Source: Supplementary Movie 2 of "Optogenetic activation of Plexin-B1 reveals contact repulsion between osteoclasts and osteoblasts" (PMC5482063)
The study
The authors culture mouse osteoclasts, which resorb bone, together with osteoblasts, which build it, and ask whether osteoclasts affect osteoblast migration and through what signalling.

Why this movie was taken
It is part of the basic description of the two cell types together, using unmodified primary cells. Bone marrow macrophages were differentiated into large multinucleated osteoclasts in one chamber of a culture insert. Primary osteoblasts from mouse calvaria were then seeded in the neighbouring chamber and left 5-6 h to adhere, and the insert was lifted, leaving a gap as in a wound-healing assay. The osteoblast type is taken from the movie number; the frames do not label it, nor which side each cell type was plated on. Single panel, phase contrast, 10x objective, no fluorescent marker or drug. The printed clock, read as h:min:s, runs from 00:00:00 to 03:10:00; 39 frames, so about 5 min apart. The length of the scale bar is not given for this movie.

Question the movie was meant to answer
How do the shape and movement of osteoblasts behave near osteoclasts, and does anything differ if the two cell types meet?

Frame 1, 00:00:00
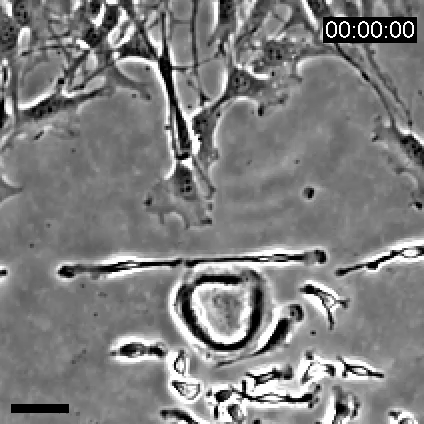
Two cell lineages that remodel bone together face each other here across a cell-free gap. Osteoclasts, made by fusion of macrophage-lineage precursors, attach through an actin-rich podosome belt and resorb bone; osteoblasts, which are mesenchymal, must then reach the resorbed site and refill it. How they are recruited or held back is the question, and lifting the insert lets them migrate toward osteoclasts and perhaps touch them.

The sides are unlabelled, but morphology suggests which is which. The crowded sheet of large, flat cells with oval nuclei, dark nucleoli and long overlapping processes is probably the osteoblasts. Their front is already uneven: a leading cell has spread a broad, thin lamella into the gap, its ragged edge pointing at the other population while its body still trails back to neighbours, so it looks polarised for migration. Others at the margin carry smaller ruffled protrusions.

Opposite lie small, bright-edged, spindle-shaped or branched cells, probably unfused macrophages or preosteoclasts, two of them stretched almost end to end along the gap. Among them sits one much larger rounded cell with a thick ring around a granular centre, most likely an osteoclast, although its nuclei cannot be counted here. No osteoblast visibly touches it yet, so this is the pre-contact baseline.

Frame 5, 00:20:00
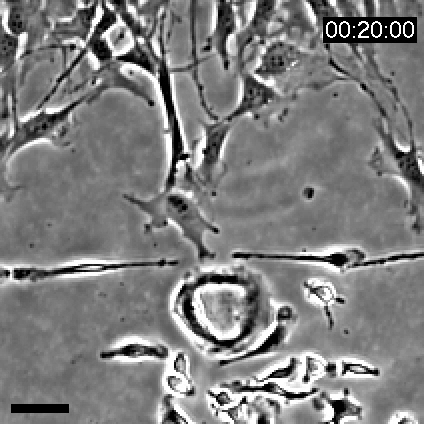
The leading osteoblast has switched from spreading a broad lamella to probing with narrow arms, and one of them probably gave it a first, brief contact with the osteoclast. By 10 min it sends a thin, kinked process between the two spindle-shaped cells to the osteoclast's near edge, although the halo there hides whether the membranes actually meet. By 15 min that process has shortened, and at 20 min a thicker arm ends just short of the osteoclast. The nucleus advances only modestly, so the protrusion moves much faster than the body, which probably reflects rapid actin turnover while adhesions and the trailing connection hold the cell back. Withdrawal could be a response to contact, but one cycle could equally be ordinary probing.

The spindle cells slide apart, each drawing its thin tail behind it. They begin separating before the process arrives, so the osteoblast did not start that movement. The osteoclast remains in place while its thin margin ruffles and remodels, showing no sustained retreat.

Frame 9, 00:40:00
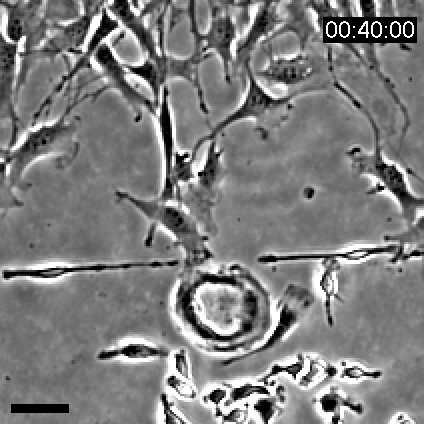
The leading osteoblast reaches the osteoclast again and this time holds there instead of withdrawing. Its arm meets the osteoclast's near margin by about 25-30 min, and by 40 min the tip has widened into a thin, ruffled lamella lying against or over that margin, while the side arm nearest it has shortened. The nucleus also moves closer, so adhesions at the new front are probably taking traction. Apposition lasting over 10 min weakens the idea that the earlier retraction was simple repulsion, although phase contrast cannot show whether the membranes bind or signal. The osteoclast keeps its position and granular centre, with only its thin margin remodelling, so it shows no retreat yet.

A second osteoblast pushes a lamella down beside the leader. Farther along the gap another osteoblast's lamella nears the right-hand spindle cell, and the small branched cell that began near the osteoclast moves up to that spindle cell's tail. Beside the osteoclast, a small, probably macrophage-lineage cell opens its knobbed, ruffling tip into a fan-shaped lamella directed away from it, its tail still alongside.

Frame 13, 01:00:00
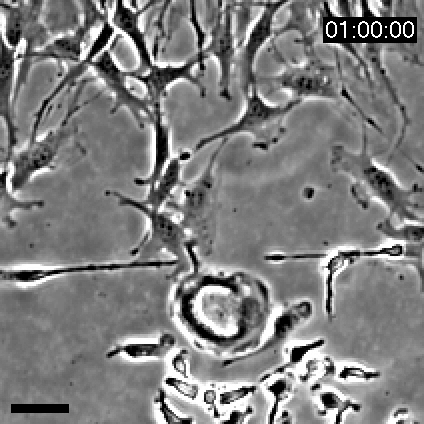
The leading osteoblast keeps contacting the osteoclast, but it is no longer spreading over it. By 45-50 min its broad front has split into a fork, with one arm following the osteoclast's near margin. At 55 min the arms are shorter, and by 60 min a narrow, dense stalk ends at the margin beside a thin sheet, at the border between the leader and the second osteoblast, so its owner is unclear. The leader's front thus extends and partly withdraws within 5-10 min, while the nucleus creeps only slightly forward. Local collapse of lamellipodial actin on contact could explain this, as could a taut adhesion or ordinary probing.

The second osteoblast moves faster, bringing its nucleus down toward the leader's side behind a thin lamella, so nearness to the osteoclast has not stopped advance. It may also be crowding the leader.

The osteoclast stays put, redistributing cytoplasm or thickness along its far side. The small cell beside it loses its fan to a blunt tip, without clear net travel. Both spindle cell bodies continue outward while their tail tips hold nearly still, probably through lingering adhesions.

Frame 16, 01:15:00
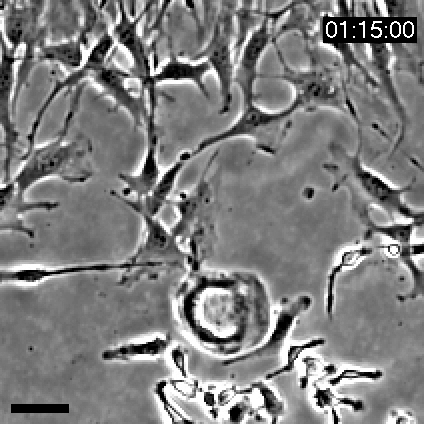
The leading osteoblast is turning its advance along the osteoclast's flank rather than spreading over it. From 65 min a new thin lamella opens on its free side, and by 75 min this spreads as a ragged front under or over the left-hand spindle cell's tail, while the nucleus shifts only slightly. Lamellipodial growth probably restarts where the edge is free; guidance by the spindle tail is another possibility. The narrow stalk still stands at the osteoclast's near margin, but by 70-75 min a gap separates it from the leader and it lies along the edge of the second osteoblast's sheet, so it probably belongs to that cell.

The second osteoblast's nucleus has nearly stopped and its front ruffles beside the stalk, whereas a third slides its body down a thinning tail and fans out behind the leader. Farther along, an osteoblast pushes a process past the right-hand spindle cell, so protrusion continues away from the osteoclast.

That spindle cell's long tail was withdrawn between 60 and 65 min, fitting the earlier idea of lingering adhesions that finally released. The small branched cell that lay across this tail stays and stretches toward the osteoblasts. The osteoclast evens out its thick far side without moving.

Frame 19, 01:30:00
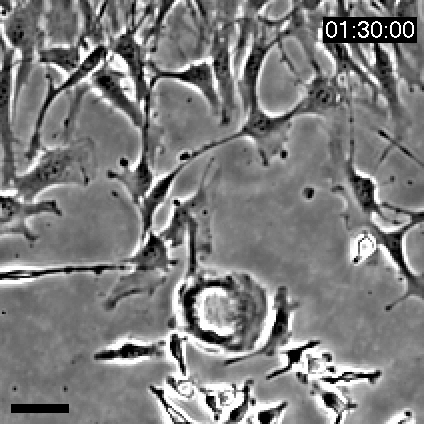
The osteoblasts next to the osteoclast are now behaving differently. The leader slides its body along the flank, its free lamella passing the left-hand spindle cell's tail to a pointed, curved edge, while its side facing the osteoclast shortens and leaves a gap. The narrow stalk still ends at the osteoclast's margin, and by 90 min it clearly runs up into the second osteoblast. That stalk thickens and straightens as the thin sheet beside it shrinks, probably under tension between an adhesion and a barely advancing body. Contact-biased protrusion could explain the leader's turn, but so could open substrate.

The osteoclast holds position, although its edge facing the osteoblasts has drawn in by roughly a tenth of its radius since 40 min; the small cell beside it swings its tip closer.

Farther off, the small branched cell, which started near the osteoclast and has crawled across to the osteoblast side, meets an osteoblast process by 80-85 min. Within the next 5 min it pulls in its long trailing process and rounds up against the osteoblast, too fast for gradual crawling. Contact may have triggered contraction, but detachment or rounding for mitosis would look alike, and one event cannot separate them.

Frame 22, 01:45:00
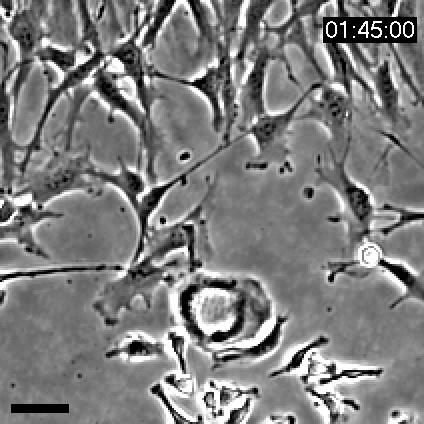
The second osteoblast now redirects its body into the space the leader is leaving, while its stalk still ends at the osteoclast's margin. By 105 min the stalk bends sharply from a broad arm reaching toward the leader, so the cell is probably pulling in two directions, with an adhesion still holding the old front. The leader's compact body flattens quickly between 95 and 100 min as its ragged lamella advances along the flank into open substrate. This favours continued turning, but still cannot separate a contact signal from free space.

The osteoclast stays anchored while its dark inner ring thickens on the far side, probably reflecting cytoplasmic or cortical redistribution. The small neighbouring cell bends around its far margin, and whether fusion will follow cannot be judged.

Farther off, the small cell that had crawled across from the osteoclast side becomes nearly spherical and stays attached beside a lamella emerging next to it. The osteoblast it touched narrows and draws away after 95 min. Detachment, stress or mitotic rounding could explain the sphere. Elsewhere the third osteoblast reaches sideways to an osteoblast neighbour.

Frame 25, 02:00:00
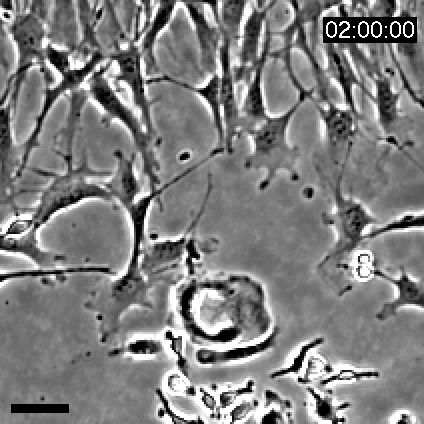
The rounded small cell divides, so its rounding was mitotic rather than detachment. The sphere elongates by 110 min, pinches at 115 and is two joined round halves by 120, as an actomyosin ring would do. This cell was therefore a cycling one, and because it began among the small cells beside the osteoclast it was probably a macrophage precursor. The osteoblast beside it moves its body closer and spreads a thin sheet around the pair.

The leading osteoblast keeps crawling along the osteoclast's flank, its nucleus now following a front that points toward a small cell beyond. The second osteoblast's stalk straightens at 110-115 min, then thickens and shortens by 120, with only a thin end near the osteoclast, so its pull is changing. A fourth osteoblast, which has lain between the leader and the third, stretches down toward the leader as its long tail thins to a strand, while the osteoblast farther behind extends two knobbed arms into the gap.

Farther from the osteoclast, a flat osteoblast narrows into a taut arc, so contraction is not confined to contact. The osteoclast stays put, and its small neighbour compacts along its margin without visible fusion.

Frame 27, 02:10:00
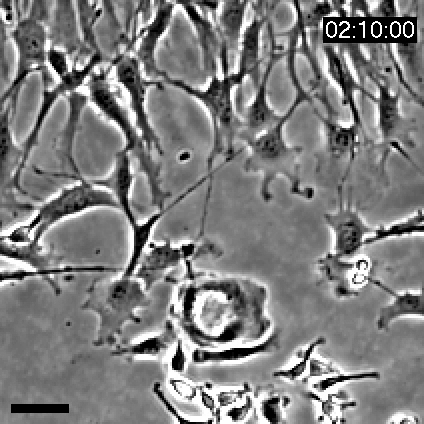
The leading osteoblast has stopped travelling and is spreading. Its nucleus barely moves while the ragged lamella broadens, and by 130 min its tip reaches the tail of the small cell beyond. That cell has opened a thin sheet toward the osteoclast, so the leader's free path may be closing.

The second osteoblast's stalk still reaches the osteoclast's margin, now thin but intact beneath a dense knob, so the attachment has survived the shortening. The fourth osteoblast's body slides toward the leader while its fine strand still spans back to the knobbed osteoblast by 130 min, suggesting that it is stretched between two neighbours.

The arc-shaped osteoblast thickens as its fine rear processes diminish, consistent with continuing contraction. The osteoblast beside the dividing cell withdraws its rear into thin retraction fibres and its front sheet into a compact, ruffled lobe. The two daughters are still round and closely paired; whether abscission is complete cannot be resolved. The osteoclast holds position, but its thick ring evens out around the centre, probably through renewed cytoplasmic redistribution.

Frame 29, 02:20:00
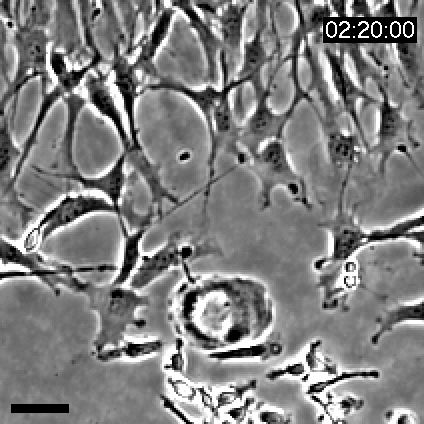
The leading osteoblast is consolidating from a broad, ragged spread into a narrower front aimed at the small cell beyond. Its side spikes withdraw, its nucleus edges forward, and its tip now abuts that cell. An osteoblast on the leader's outer side has meanwhile sent an arm across the spindle cell's tail, and by 140 min its dark tip meets the leader's edge, so osteoblasts are now contacting the leader from the side as well as behind. The small cell has lost its sheet toward the osteoclast and become a compact rod along the leader's tip. Contact may have helped collapse the sheet, but the timing alone cannot show that.

The second osteoblast streamlines its body while its stalk remains at the osteoclast, supporting a persistent attachment there. The knobbed osteoblast brings its nucleus into the gap and draws one knob back, while the fourth osteoblast's strand to it thins.

Beyond the dividing pair, an osteoblast withdraws its fine process, leaving faint fibres, and extends a different arm; protrusions turn over away from the osteoclast too. The daughters remain round and side by side. The osteoclast rounds its far margin without travelling, as the small cell beside it slides along that edge, still without visible fusion.

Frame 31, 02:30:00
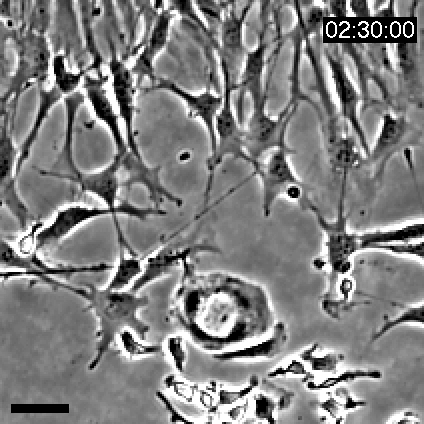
The leading osteoblast now gets past the small cell that seemed to close its path, so contact there did not stop it. The small cell draws in its end at the leader's tip by 145 min and bends into a compact comma. The leader's front meanwhile narrows into a pointed arm by 150 min, reaching beyond the level of the osteoclast's far margin, with a side arm still facing the osteoclast, although its nucleus hardly moves. The neighbouring osteoblast's arm now lies continuous with the leader's outer edge.

The second osteoblast keeps its stalk on the osteoclast, now shorter and broader at the base; this looks like a durable adhesion under changing tension. The fourth osteoblast shortens and slides toward the leader, while a fine strand still spans back to the gap's other osteoblasts.

The arc-shaped osteoblast's ragged sheet, beyond its crossing with a neighbour, condenses into a narrow arm by 150 min, which could be a sheet in retraction or a new protrusion. The knobbed osteoblast gains a thin link to the cell beside the daughters. One daughter darkens and the other elongates, suggesting unequal respreading. The osteoclast stays put as its small neighbour opens a lamella around its far margin.

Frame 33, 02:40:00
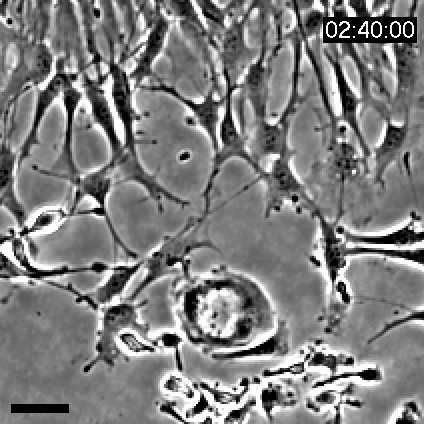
The arc-shaped osteoblast draws itself in well away from the osteoclast, so strong retraction does not require contact with one. Between 150 and 155 min its body narrows and the sheet past its neighbour condenses into a stiff rod; by 160 min that rod is a short knob at the crossing and the body a small, bright-edged spindle. Slow shortening and then rapid recoil suggest actomyosin tension pulling adhesions loose. The small cell that divided also drew in its processes before rounding, so this may be preparation for mitosis rather than a collapse.

The leading osteoblast also shortens its pointed arm into a forked, knobbed tip, but its nucleus edges forward as its outer side narrows, so it is slimming rather than reversing. The neighbouring osteoblast's arm thins to a beaded process that still touches it. The small comma-shaped cell now touches or overlaps the leader and reaches another small cell beside the osteoclast.

The second osteoblast keeps its stalk at the osteoclast, which enlarges its granular centre without moving. The osteoblast beside the daughters slims while its front extends.

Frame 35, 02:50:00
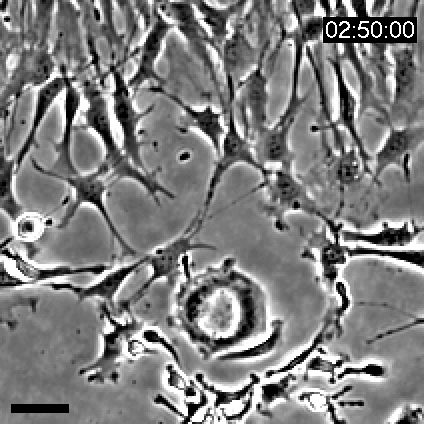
The arc-shaped osteoblast rounds up completely, so its earlier retraction was probably preparation for division. Between 165 and 170 min its bright-edged spindle becomes a sphere, leaving beaded remnants of its rod behind. The earlier dividing cell passed through the same shape, but detachment or stress would look alike until a furrow appears.

The leading osteoblast keeps slipping past the osteoclast. At 165 min its nucleus and front lobe move forward, then by 170 min its body narrows into a dark, ragged strip, probably as contraction outpaces new spreading. Behind it, the fourth osteoblast stretches between its neighbours and now looks continuous with the beaded arm that had touched the leader, which has lost that link.

The second osteoblast's stalk still stands at the osteoclast, but its link to the cell body is less clear. The osteoclast is not passive here: it pushes ruffled lobes from its edge facing the osteoblasts, regaining the width lost since the first hour, and shifts its thick ring toward its far side without travelling.

Beside the daughters, the osteoblast's body shortens while its front and a small cell near the osteoclast join into one curved bridge; which cell contributes more is unclear.

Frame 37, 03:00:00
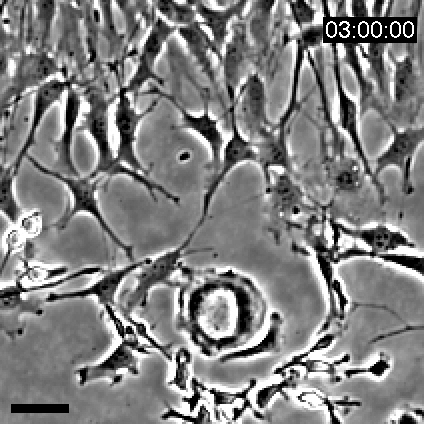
The arc-shaped osteoblast divides, confirming that its rounding was mitotic: its sphere, dark-centred at 170 min, is a bright pair of round halves by 175 min. By 180 min both daughters are less spherical and the nearer bead has gone, suggesting early respreading. Of the older daughters, the one still traceable stays small, narrow and bright-edged beside its osteoblast neighbour, unlike the broad osteoblasts, which fits its probable macrophage lineage.

At the osteoclast, the second osteoblast's long-lived stalk shortens and bends by 175 min and is no longer distinct by 180, perhaps released or drawn in. That osteoblast's body, nearly still for the previous 40 min, begins to slide along the flank, with only fine processes reaching the margin. The osteoclast's near edge is at its widest at 175 min, so the advancing margin could have shortened or displaced the stalk; its dark ring thickens on the far side without travel.

The leader's ragged strip fans out again behind a taut dark process, showing that its narrowing was reversible. Beside the older daughters, the osteoblast lengthens as the curved bridge thins.

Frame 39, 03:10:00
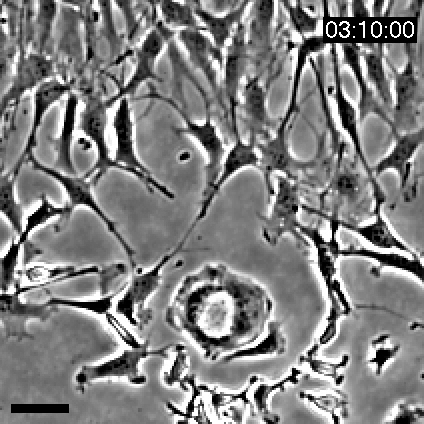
The second osteoblast, having lost its stalk, now pulls away from the osteoclast. At 180 min its body and fine processes lay against the near margin. By 185 min a gap opens and its forward process toward the small cells has shortened, and by 190 min it is a compact body with a dark, contracted front on a taut tail, its nucleus carried along the flank and outward, probably through actomyosin retraction after adhesions released. The osteoclast's already lobed thin edge ruffles a little farther out on the vacated side, and its dark ring disperses into a granular zone on the far side. Either cell could have started the separation.

The arc-shaped osteoblast's daughters respread quickly, from bright halves to dark, diverging spindles within 10 min. The leader keeps its flattened body past the osteoclast and a thin process to the small cell.

Contact here was therefore followed by turning in the leader, and by long persistence and then withdrawal in the second osteoblast, but retraction also occurs away from the osteoclast, so this movie alone cannot prove a specific repulsive signal.

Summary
Osteoblasts crossed the gap by extending thin lamellae, building traction and pulling in their rears, while the probable osteoclast stayed in place and remodelled its ring and margin. The leading osteoblast probed toward the osteoclast by 10-20 min and lay against or over its margin at about 25-40 min. It then forked and partly withdrew (45-60 min) and opened a new front along the flank (65-105 min). Its nucleus was level with the osteoclast by about 160 min, and its body lay beyond the far margin by 185-190 min. A second osteoblast followed, its narrow stalk ending at the osteoclast's margin until about 175 min. By 180 min this cell's body lay along the flank without a distinct stalk; by 185-190 min it had contracted and moved away. Cells elsewhere in the gap also retracted. Two rounded and divided: a small branched cell that had crawled over from beside the osteoclast, probably a macrophage precursor (115-120 min), and an osteoblast (by 175 min). Nearby osteoblasts advanced on both sides, yet the area directly in front of the osteoclast was still largely open at 190 min.

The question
Partly answered. Osteoblasts near the osteoclast stayed motile and changed shape repeatedly. After apparent contact, the leader partly withdrew its front, turned and crawled past (45-190 min; see 75 and 120 min). The second osteoblast, its nucleus nearly still from 135 to 175 min, lost its stalk and then moved along the flank and outward by about half the scale bar in 15 min (175-190 min). This fits contact-dependent repulsion or redirection. However, the leader's apposition lasted over 10 min, the stalk persisted for about 100 min, and strong retraction occurred without osteoclast contact, most clearly before an osteoblast's division. Phase contrast cannot confirm membrane contact or cell identity, and there is one osteoclast and no osteoblast-only control, so the movie cannot show that contact caused the turning. Nor does it report a signal; Sema4D on osteoclasts acting through Plexin-B1 on osteoblasts is a candidate from other work (PMC6018527).

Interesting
The second osteoblast kept a stalk at the osteoclast while its body turned aside (75-175 min). This could be a cell-cell adhesion, or a substrate adhesion that happens to end there; I am moderately sure it persisted, unsure what held it. Membrane-labelled cells, cadherin and paxillin imaging, and laser cutting of the stalk would separate these.

The osteoclast's edge facing the osteoblasts drew in by about a seventh of its radius between the first hour and 90-155 min, then spread again with ruffled lobes from about 160 to 175 min. The stalk was lost, and the osteoblast left, only after that. The advancing margin might have triggered the release, or the two may coincide; the order is clear, the link is not. Ring changes alone say little, since the ring of a larger osteoclast crowded by neighbouring cells also breaks and reforms (Supplementary Movie 1). LifeAct imaging, comparing many osteoclasts with and without contact, would test it.

A small, probably macrophage-lineage cell slid around the osteoclast's margin and stayed beside it throughout, without visible fusion. It could be a precursor that is not yet fusion-competent, or another cell type adhering there. The association is clear, the identity is not. Lineage labels, cytoplasmic dye transfer and longer imaging, with or without blocking DC-STAMP, would help.

